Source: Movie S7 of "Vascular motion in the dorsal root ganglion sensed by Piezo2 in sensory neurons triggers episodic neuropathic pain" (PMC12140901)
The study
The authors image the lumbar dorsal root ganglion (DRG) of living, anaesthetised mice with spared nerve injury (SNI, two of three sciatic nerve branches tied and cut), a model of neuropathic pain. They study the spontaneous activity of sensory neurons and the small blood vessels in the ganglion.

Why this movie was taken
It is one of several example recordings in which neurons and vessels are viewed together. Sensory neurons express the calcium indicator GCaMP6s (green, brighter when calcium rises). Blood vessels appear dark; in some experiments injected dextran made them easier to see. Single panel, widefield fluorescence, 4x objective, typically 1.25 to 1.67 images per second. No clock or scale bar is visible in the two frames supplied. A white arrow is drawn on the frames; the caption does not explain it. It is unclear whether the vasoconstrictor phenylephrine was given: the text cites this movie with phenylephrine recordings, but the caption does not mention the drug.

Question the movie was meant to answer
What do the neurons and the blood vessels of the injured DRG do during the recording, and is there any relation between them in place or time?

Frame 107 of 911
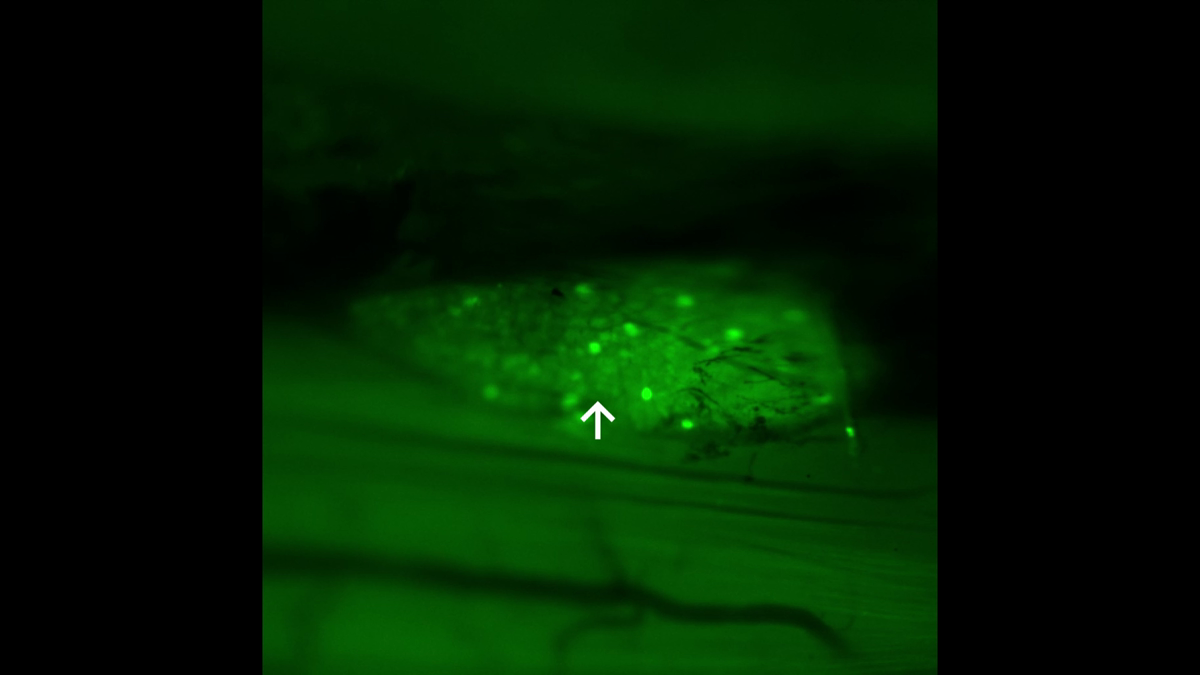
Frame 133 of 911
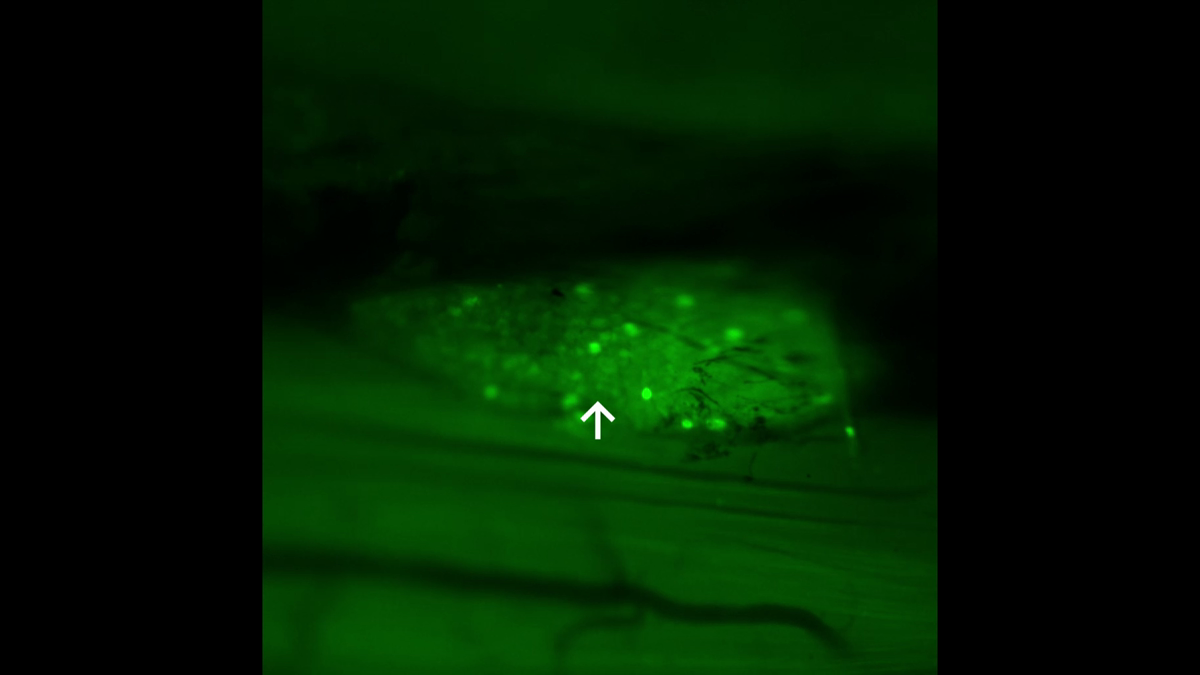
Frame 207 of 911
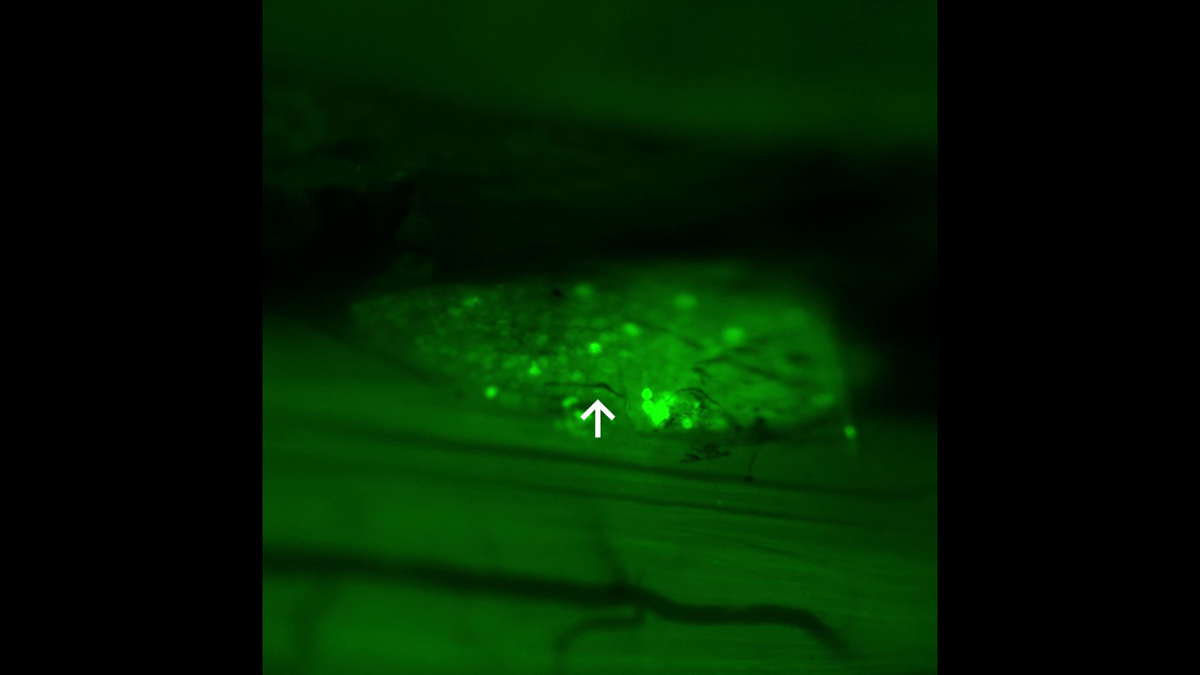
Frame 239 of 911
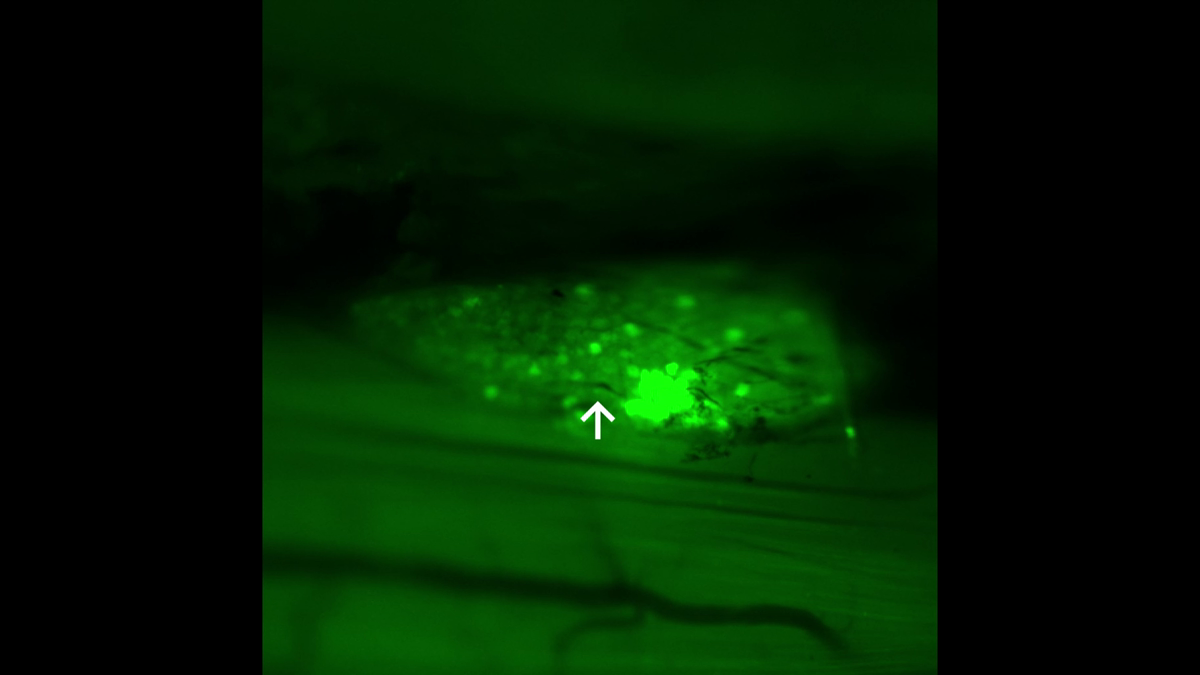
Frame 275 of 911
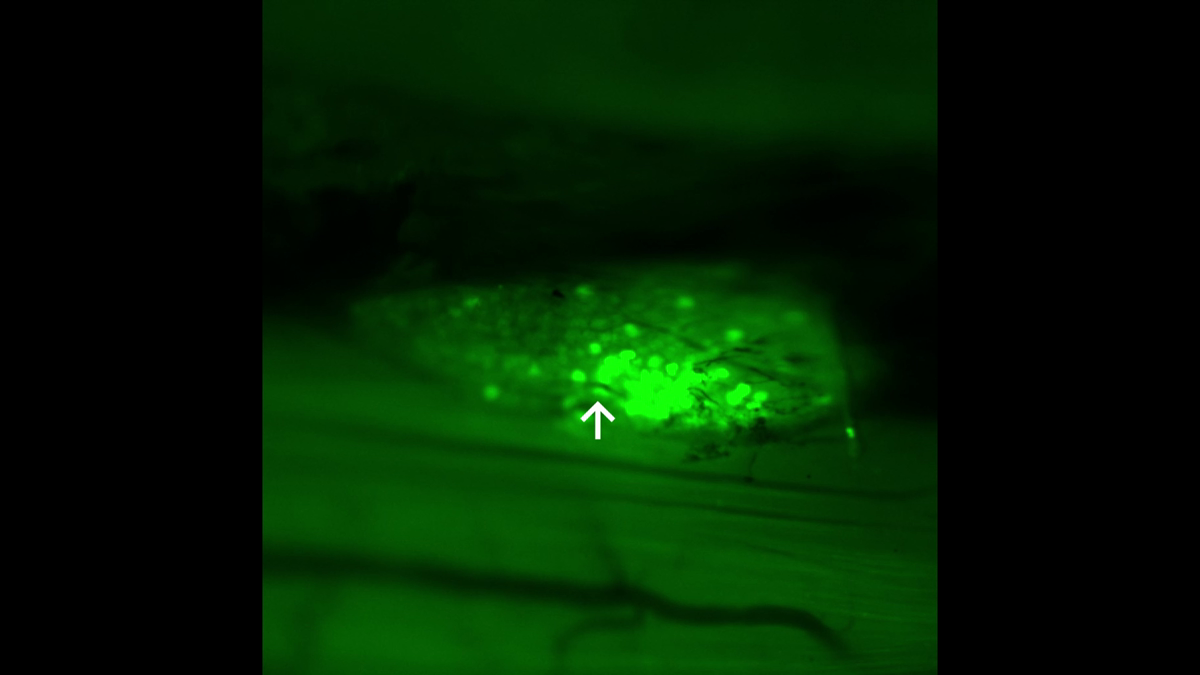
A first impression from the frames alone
A vessel-like line appears abruptly, and the cluster of active neurons then starts at its end. Seen: the dark line is absent at frame 145 and present by 147, with no sharper focus at the narrow end. Somata near its tip raise calcium from about frame 183. A tight core group at its other end follows from about 195. The lag is tens of seconds at the stated rates. Inference: blood entering a closed or collapsed vessel may stretch, reoxygenate or chemically stimulate injured somata. If so, a sudden flow transition, rather than steady flow, would be the trigger. Against this, two border sites fired before the line emerged, and this is one event in one recording.

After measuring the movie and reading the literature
A vessel-like line appears before neighbouring neurons fire
In an injured sensory ganglion a thin, dark, vessel-like line abruptly becomes visible and nearby nerve cells light up some 40 to 50 frames later, which is the order the authors' own caption for this movie reports, and one event cannot show that the vessel caused the firing.

What is missing comes first: the file has no label for plasma, no resolved red cells, no occlusion, and only one line onset with one large cluster. Cause therefore cannot be tested here.

After nerve injury, neighbouring sensory neurons fire in clusters, and the authors propose that moving small vessels set them off. The first reader saw a dark line appear before such a cluster. The line is real. Its bend has no contrast at frames 143 and 145 and clear contrast at 147; the left limb follows at 149-151, so it extends right to left from a strand that was already present. At equal sharpness, contrast was near zero in 54 earlier frames and averaged 0.29 or 0.43 in 18 later ones. Tissue hardly moved. Steps near 163 and 182 are refocusing.

The neural order is as described: cells by the left tip rise from 183-193, core cells beyond the right end from 195-197. The lags, about 38 and 50 frames, are several times the 4-5 s in the Fig 2G legend, if file frames are acquired frames.

Several measurements go against the vessel as trigger. Two of seven sampled cells fired before the line and a third was climbing. The line later arched by 10-14 pixels without a second cluster. In S3, one darkening wave preceded adjacent firing and a larger one did not. In S5, a border line much like this one grew at steady focus before local firing, and was lost from view before a later cluster, but it also jumped in shape without prompt firing, and one local firing episode had no identified line event. So 2 of 5 other movies repeat the order and both hold mismatches. Uninjured tissue could not be judged, because refocusing spoiled the one such recording.

The paper already owns the finding. Its caption for this movie says that firing followed displacement of an adjacent vessel, the S6 caption says onset of blood flow, and the text counts vascular responses before 24 of 58 phenylephrine-evoked and 17 of 51 spontaneous clusters. It argues against low oxygen because poking works without flow. What is added is small: the line was not visible beforehand at equal focus, its growth has a direction, the lag is long, and some neurons fired first. A count of vessel events with and without firing, against shuffled times, is the next test.

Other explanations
1. Common cause (about 35% for the timing): drug, sympathetic or pressure drive acting on vessels and neurons, or a wave already under way. For: cells at 103, 121 and about 133-145 precede the line. Against: the first pair were decaying by 180. Drug status is not stated in the caption.
2. Coincidence (about 35%): one event; vessel events without prompt firing occur in S3 and S5, and firing without an identified line event in S5.
3. Displacement of an already filled vessel rather than filling (about 40% for the line itself): for, caption wording and later arching, and the S5 line shifts shape; against, no matching dark line nearby vanishes. Brightening under the bend lies beside the drawn arrow and is not decisive.
4. Thread, fluid edge or fold (about 10%): for, a thread-like line in S9; against, junction with a strand and the similar S5 line.
5. Focus artefact: rejected for the onset; it does explain steps at 163-165 and 181-183.
6. Reoxygenation or chemical trigger (<10%): the paper argues against hypoxia because poking evokes clusters ex vivo without flow.

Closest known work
PMC12140901 (source, opened): same event and same order; it says displacement and proposes Piezo2 mechanosensing rather than reoxygenation. Left as new: only the matched-focus proof that the line was not visible before, its direction of growth, the longer lag, the earlier border firing, and counter-examples. PMC11491361 (opened): commentary on vascular pulsation driving olfactory bulb neurons through mechanosensitive channels; same direction, but rhythmic and in brain. PMC7546852 and PMC7037473 (abstracts only): vasculo-neuronal coupling review; Piezo channels in migraine. Five searches found no other DRG report of vessel opening before clustered firing.

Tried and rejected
Focus as cause of onset: rejected by matched sharpness. Whole-tissue jump: rejected. First ridge kymograph was contaminated by the arrow; re-measured on fixed patches. First cross-movie scan failed on memory and noise; later scans recovered the known event and the S3 waves, but many hits are drawn marks, and the S5 hit at 517 is a fading or refocused cluster. The blob-rise detector failed its check: it missed the visible S3 firing near 105 and flagged refocusing, so it is not used. Width estimates at x=570 before frame 600 mixed in a dark patch and are not used. The S3 bright-pixel rise after 780 comes with a vessel shift of about 2 px and is not counted. S5 pixel counts near 373 and 385 may be the drawn asterisk. Earlier statement that S5 had no abrupt line was wrong and is withdrawn.

